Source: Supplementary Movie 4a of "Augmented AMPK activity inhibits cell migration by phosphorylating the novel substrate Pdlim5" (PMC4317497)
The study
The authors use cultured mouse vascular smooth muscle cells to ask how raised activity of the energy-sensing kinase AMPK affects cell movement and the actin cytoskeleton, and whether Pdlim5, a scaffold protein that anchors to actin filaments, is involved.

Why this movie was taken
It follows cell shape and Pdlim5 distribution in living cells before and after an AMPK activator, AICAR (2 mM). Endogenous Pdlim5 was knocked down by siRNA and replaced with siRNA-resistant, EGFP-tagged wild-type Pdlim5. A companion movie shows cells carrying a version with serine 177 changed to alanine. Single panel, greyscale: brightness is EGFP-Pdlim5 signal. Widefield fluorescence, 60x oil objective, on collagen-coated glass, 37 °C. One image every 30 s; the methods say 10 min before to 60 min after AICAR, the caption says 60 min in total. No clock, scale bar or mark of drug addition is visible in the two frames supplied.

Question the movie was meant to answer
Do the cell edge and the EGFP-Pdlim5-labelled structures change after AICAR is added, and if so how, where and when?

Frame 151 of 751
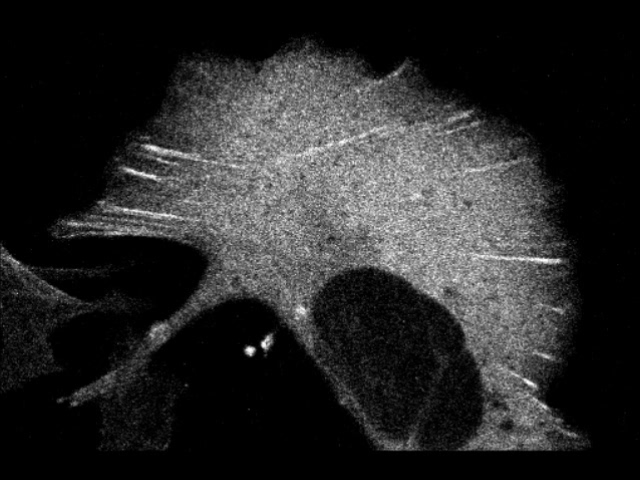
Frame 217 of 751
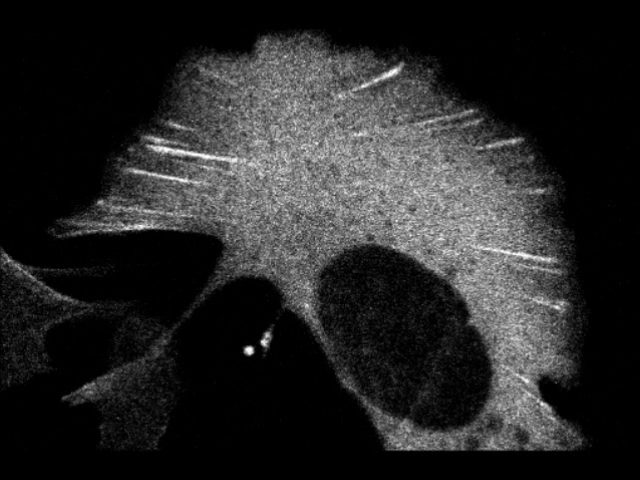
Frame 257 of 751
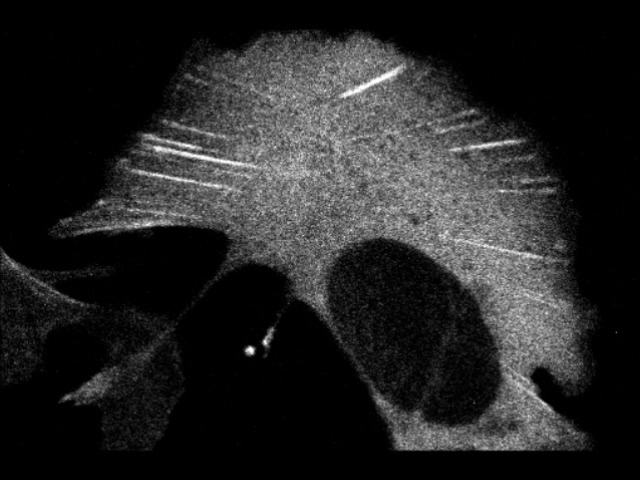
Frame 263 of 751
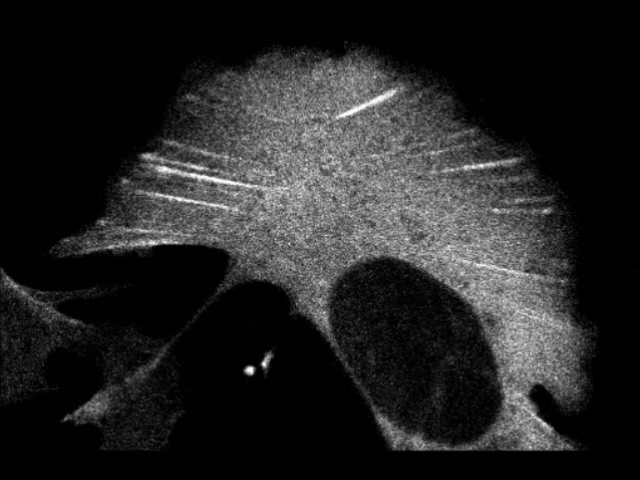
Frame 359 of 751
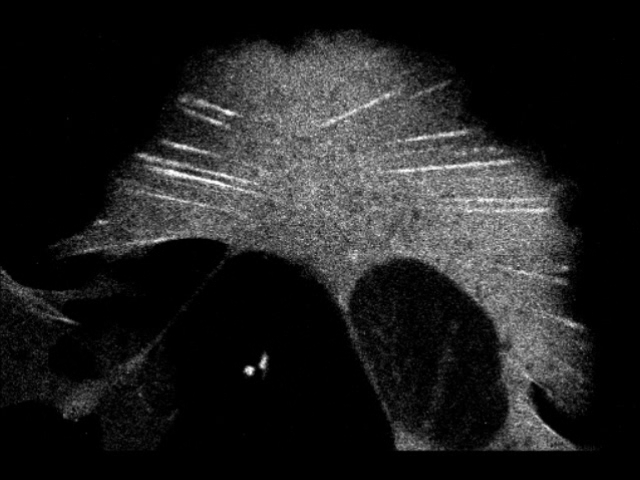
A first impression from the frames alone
The cross-lamella Pdlim5 link is not a single late event: opposing streaks nearly met early too. The notes treat the meeting of opposing bundles at 609-645 as a late, unique event. Around frame 128 the neighbour-side streak and the long streak of the opposite side already extend until their inner ends almost touch at a shallow angle. By 149 the gap is wider again, and by 213-217 the inner half of the long streak is gone. Around 234 faint label again comes close from both sides. If this recurs, the cell may repeatedly try to build a transverse contractile fibre across the lamella and fail. The first near-meeting, at about 10-11 min, is too early to be a confident AICAR response. This weakens any reading of the late link as a drug effect. Inference: a clamped length, central rearward pull or insufficient antiparallel overlap stops the fusion each time.

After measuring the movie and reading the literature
Opposing fibres approach early, link clearly only later
In one drug-treated muscle cell, one pair of fibres from opposite edges came within a few micrometres about ten minutes after the drug and drew apart again, while a different pair showed a clear link some 47-55 minutes after it.

Actin, myosin, laser cutting, an untreated control and a second WT cell are all missing, so nothing here tests why fibres fail or succeed in joining, or whether the drug matters. What follows is 1 early approach and 1 late link in 1 cell.

Stress fibres anchored at the cell edge grow inward, and facing fibres can join. The first reader saw an early forerunner of the late link and argued that this weakens a drug effect.

The early approach is real for the pair I tracked. The gap between inner ends falls from 8.4 um at frame 79 to about 4 um at 103-127, and re-opens to 6.5-8 um by 169-193. The fitted lines cross between the tips, and the debris marker is stable. The smallest value, 2.3 um at 133, is one image with neighbours of 4.1 and 4.9. The gap is still 3.3-3.5 um at 145-151, so separation is later than claimed. The right streak does lose its inner part. The renewed approach at 234 is not supported.

Contact is not shown. Label in the early gap peaks at z 3.6-4.0, but wide-gap frames reach 3.6-4.6, another measure shows no peak, and threshold tracing never brought the gap below about 8 um. The later pair, which are different bundles, exceed z 5 in 10 of 11 images tested from 585 to 663; frame 603 gives only 2.1. Straight-line tips there remain 3-6 um apart, which I read as a kinked joint. Thus the late link is the clearest continuity I measured, and "repeated failed attempts" is not supported.

The drug argument rests on wrong timing. Matched by eye, Fig. 5b panels 05:00, 10:00 and 60:00 correspond to frames about 61-85, 145 and 745. The movie starts at most about two minutes before AICAR, so the approach falls about 9-11 min after it, and the authors already mark inward growth at 05:00. Streaks also exist before the drug, so the event neither supports nor weakens a drug effect. The one S177A cell has too few streaks to score.

The paper describes inward growth and shows both facing streaks and the link, without discussing joining in what I read. The nearest paper opened reports opposing dorsal fibres fusing in U2OS cells; a review describes the same process. What remains new is one gap trace with a Pdlim5 label. This is an ordinary near-meeting of stress fibres and of low interest.

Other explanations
1) Repeated failed attempts at one transverse fibre (first reader), stopped by clamped length, rearward pull or poor overlap. For: other ends face each other by eye. Against: 1 of 1 quantified early approaches involves a different pair from the late link; the claimed repeat at 234 is not supported; the late pair does link. Mechanism untested. About 0.08.
2) The early approach is drug-independent because too early. Against its premise: Fig. 5b panels 05:00, 10:00, 60:00 match frames about 61-85, 145, 745 by eye, so the movie starts about 0-2 min before AICAR and frame 133 is about 9-11 min after it. For independence: streaks exist at -10:00 and 00:00. No vehicle movie; about 0.3 that AICAR plays no part, undecidable here.
3) Geometry: the lamella narrows (segmented area 137,000 to 103,000 px, partly affected by field shifts). Compatible with the best reading; about 0.4 that it contributes.
4) Noise, focus or drift. Against: approach over about 10 images with a stable marker. About 0.05 for the approach itself, about 0.6 for the 2.3 um minimum and for the faint early bridge.

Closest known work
Nearest, opened in passages: PMC4714978 (Tojkander 2015). Dorsal fibres of Rif-TN U2OS cells 'occasionally bent or fused with another elongating dorsal stress fiber initiated from the opposite side of the cell'; AICAR gives early maturation of ventral fibres. Same: opposing fibres meeting, AMPK link. Differs: U2OS, GFP-actin, 16 h AICAR on glass.
PMC3718327 (Vallenius review 2013, opened in passages): ventral fibres can form by fusion of two dorsal fibres without arcs, citing Hotulainen and Lappalainen, which I did not open.
PMC7426503 (Pdlim5 review, keyword passages only): Pdlim5 on stress fibres via alpha-actinin; no meeting events.
PMC7109629, PMC7877910: search results only, not opened.
Left as new: only a gap trace of one approach-and-separation, with EGFP-Pdlim5, in one smooth muscle cell.

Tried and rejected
Template registration to debris ran away; dropped, frames 1-257 used unregistered. Threshold ridge paths gave early gaps never below about 8 um and no mid-gap peak at 127-133; the path switched between parallel streaks and the threshold missed visible ones, so they were not used for gap size, but they count against an early bridge. In the late pair a check gave gaps falling from 9-11 um to 2.4-4.8 um at 609-651, closest at 639. Line-fit values at 609-621 and 669-673 are mis-fits around jumps. In a check chords were set from a check tips, partly smoothed by hand, and tip bleed-through is possible; wide-gap frames 193 and 217 show its false-positive level is near z 4-5, so early z 4.0 is not evidence of a bridge.

